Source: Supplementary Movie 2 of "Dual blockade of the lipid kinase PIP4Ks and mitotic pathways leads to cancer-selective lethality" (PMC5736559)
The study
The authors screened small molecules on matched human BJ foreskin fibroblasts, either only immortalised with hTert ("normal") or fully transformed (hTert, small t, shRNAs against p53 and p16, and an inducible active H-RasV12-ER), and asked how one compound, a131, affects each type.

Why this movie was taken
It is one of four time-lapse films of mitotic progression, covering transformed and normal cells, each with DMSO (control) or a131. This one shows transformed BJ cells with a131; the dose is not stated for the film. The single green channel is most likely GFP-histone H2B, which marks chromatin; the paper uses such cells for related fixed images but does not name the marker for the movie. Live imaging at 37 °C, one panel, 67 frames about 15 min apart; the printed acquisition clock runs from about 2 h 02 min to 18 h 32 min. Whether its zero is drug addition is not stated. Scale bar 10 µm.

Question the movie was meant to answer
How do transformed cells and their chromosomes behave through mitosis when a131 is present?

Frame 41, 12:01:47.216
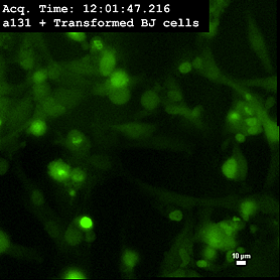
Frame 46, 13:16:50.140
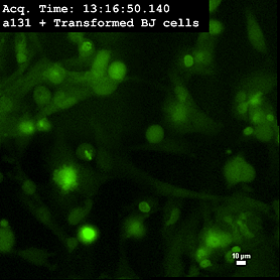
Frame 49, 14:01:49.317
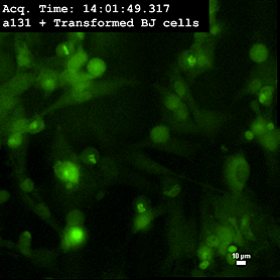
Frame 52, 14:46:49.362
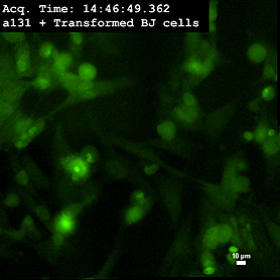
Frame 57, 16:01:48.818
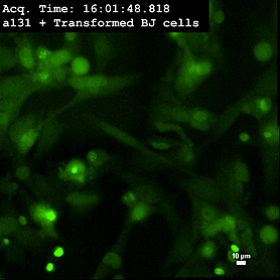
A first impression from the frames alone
Chromosome plate forms, splits into paired bars, scatters, then re-forms within one undivided mitosis. Seen: twisted chromatin at 11:46 becomes a bar at 12:16, an irregular clump at 12:46, short parallel bars at 13:46-14:01, separate clumps at 14:31-14:46, a bar again near 15:16-15:31, and a lumpy ring by 16:31, with no separation into daughter sets by 18:31. Established: prolonged metaphase can cause cohesion fatigue, which scatters chromatids and is generally hard to reverse. Inference: regaining a bar fits whole chromosomes losing and regaining stable attachment (or a spindle collapsing and rebuilding) better than simple cohesion fatigue. A tilting spindle could explain part of it, but the separate clumps are harder to obtain by tilt alone. This would place the a131 defect in maintaining alignment rather than achieving it.

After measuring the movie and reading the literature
Stuck cell's chromosome plate turns; scattering is unproven
In one drug-treated cell stuck in division for almost seven hours, the chromosomes change from a bar to a clump and back while the bar turns, but the film cannot show whether they really lost and regained their alignment or were only seen from another side.

First, what cannot be settled. To choose between chromosomes losing alignment and a plate seen from different sides needs z-stacks, a spindle marker and finer time steps. None exists for this film, and my own measures do not decide it: simulations of a rotating plate, a plate loosening in place and a plate alternating with a compact unaligned cluster gave nearly the same long axis, width-brightness relation and object count.

What is seen: one transformed fibroblast in a131 condenses its chromosomes at frame 40 and is undivided at the last frame, at least 6 h 45 min later. Its chromatin goes through branched, bar, clump, bar, hooked, hourglass, bar and lumpy-disc shapes; drift and repeated frames do not explain this. It does not visibly scatter: it is one connected object in 21 of 22 frames, no longer in the supposedly scattered frames 51-52 than in the bar frames. And the bar turns: by about 75 degrees in the image plane over frames 42-52, with a different direction again at 55. A plate that turns in the plane may also turn out of it, and then a bar would look like a clump or disc. That last step is inference.

Against it: stray spots were flagged in 8 of 22 frames, more than in simulated intact plates (5-16%) and about the rate with 30% of chromosomes displaced (32%), although only 5 of the 8 are bright and two of those have another explanation. The late 'ring' has a bright centre rather than a hole. The shapes at 40 and 48-52 are not a flat disc, which suggests a branched plate on a multipolar spindle, as the paper shows in fixed cells.

Repeats: 2 of 5 arrested cells followed in this film show bar, other shape, bar; one ends as two patches and two keep a bar for about five frames. In the other three films it was not seen, but 2 of 2 DMSO mitoses passed in 1-2 frames as a bar, so they hardly test it.

The paper reports arrest, misalignment and multipolarity, with mitotic durations that include this cell, but I found no account of a plate lost and regained. The nearest opened paper, PMC3149067, already describes spindle rotation, rocking and scattering in prolonged metaphase; PMC2719800 describes pole coalescence.

Commitment: turning of an irregular plate about 45%, multipolar remodelling about 30%, true loss and regain about 17%. The claim that a131 harms maintenance rather than achievement of alignment rests on one ambiguous cell and is not established.

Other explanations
1. Multipolar spindle changing pole arrangement and reshaping a branched plate. For: the paper finds about 80% misaligned and about 80% with more than four centrosomes in fixed a131-treated transformed cells (Fig. 1h, Supp. Fig. 2d); frame 40 is branched. Against: simple bars at 42-43 and 46; no tubulin channel. About 0.30.
2. Whole chromosomes losing and regaining alignment (first reader). For: bar-clump-bar order, similar in cell B (2 of 5 cells); stray spots in 8 of 22 frames; simulations of a plate alternating with a compact ball fit the measures as well. Against: no dispersal beyond plate length; bar itself turning offers another cause; 15 min sampling. About 0.17.
3. Cohesion fatigue. For: long arrest. Against: bars return at 46 and 54-55, while published scattering persists for hours to the end. About 0.04. The late lumpy disc alone could be a start of it.
4. Focus, neighbour glare and low resolution as sole cause. Contribute at 51-55 and 61-67, but not at well-focused 42-47. About 0.04.

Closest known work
PMC3149067 (2011; passages opened), nearest: extended metaphase arrest leads to chromosome scattering, rotation of the spindle within the cell and extra poles; with cohesion strengthened, 35% of the cells that kept a plate showed mild spindle rocking. Same: long arrest and a turning plate in H2B films. Differs: other perturbations; rotation mostly after scattering; scattered cells did not recover. Left as new: only that a turning, reshaping plate occurs with a131.
PMC2719800 (passages opened): multipolar prometaphases become bipolar by pole coalescence in colorectal cancer lines. Same: a way for an irregular plate to become a bar. Differs: no drug, no repeated loss.
PMC5736559 (source, opened): arrest, misalignment, multipolarity.
Abstract openings only, not opened: PMC4260758, PMC3492190, PMC5732777.

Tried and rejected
Component count as a scatter test: misses even 60% displaced chromosomes in simulation. Satellite spots: misses two thirds of cases with 30% displaced. Constant long axis and the width-brightness relation as evidence for rotation: withdrawn, since loosening and compact-ball simulations match them. Hollow ring as proof of a face-on plate: not supported, centre is bright. Integrated intensity: too noisy. DMSO plates as rotation control: too short-lived. Drift and duplicated frames: excluded. Tests needed but impossible here: z-stacks, tubulin, kinetochores, finer time steps.

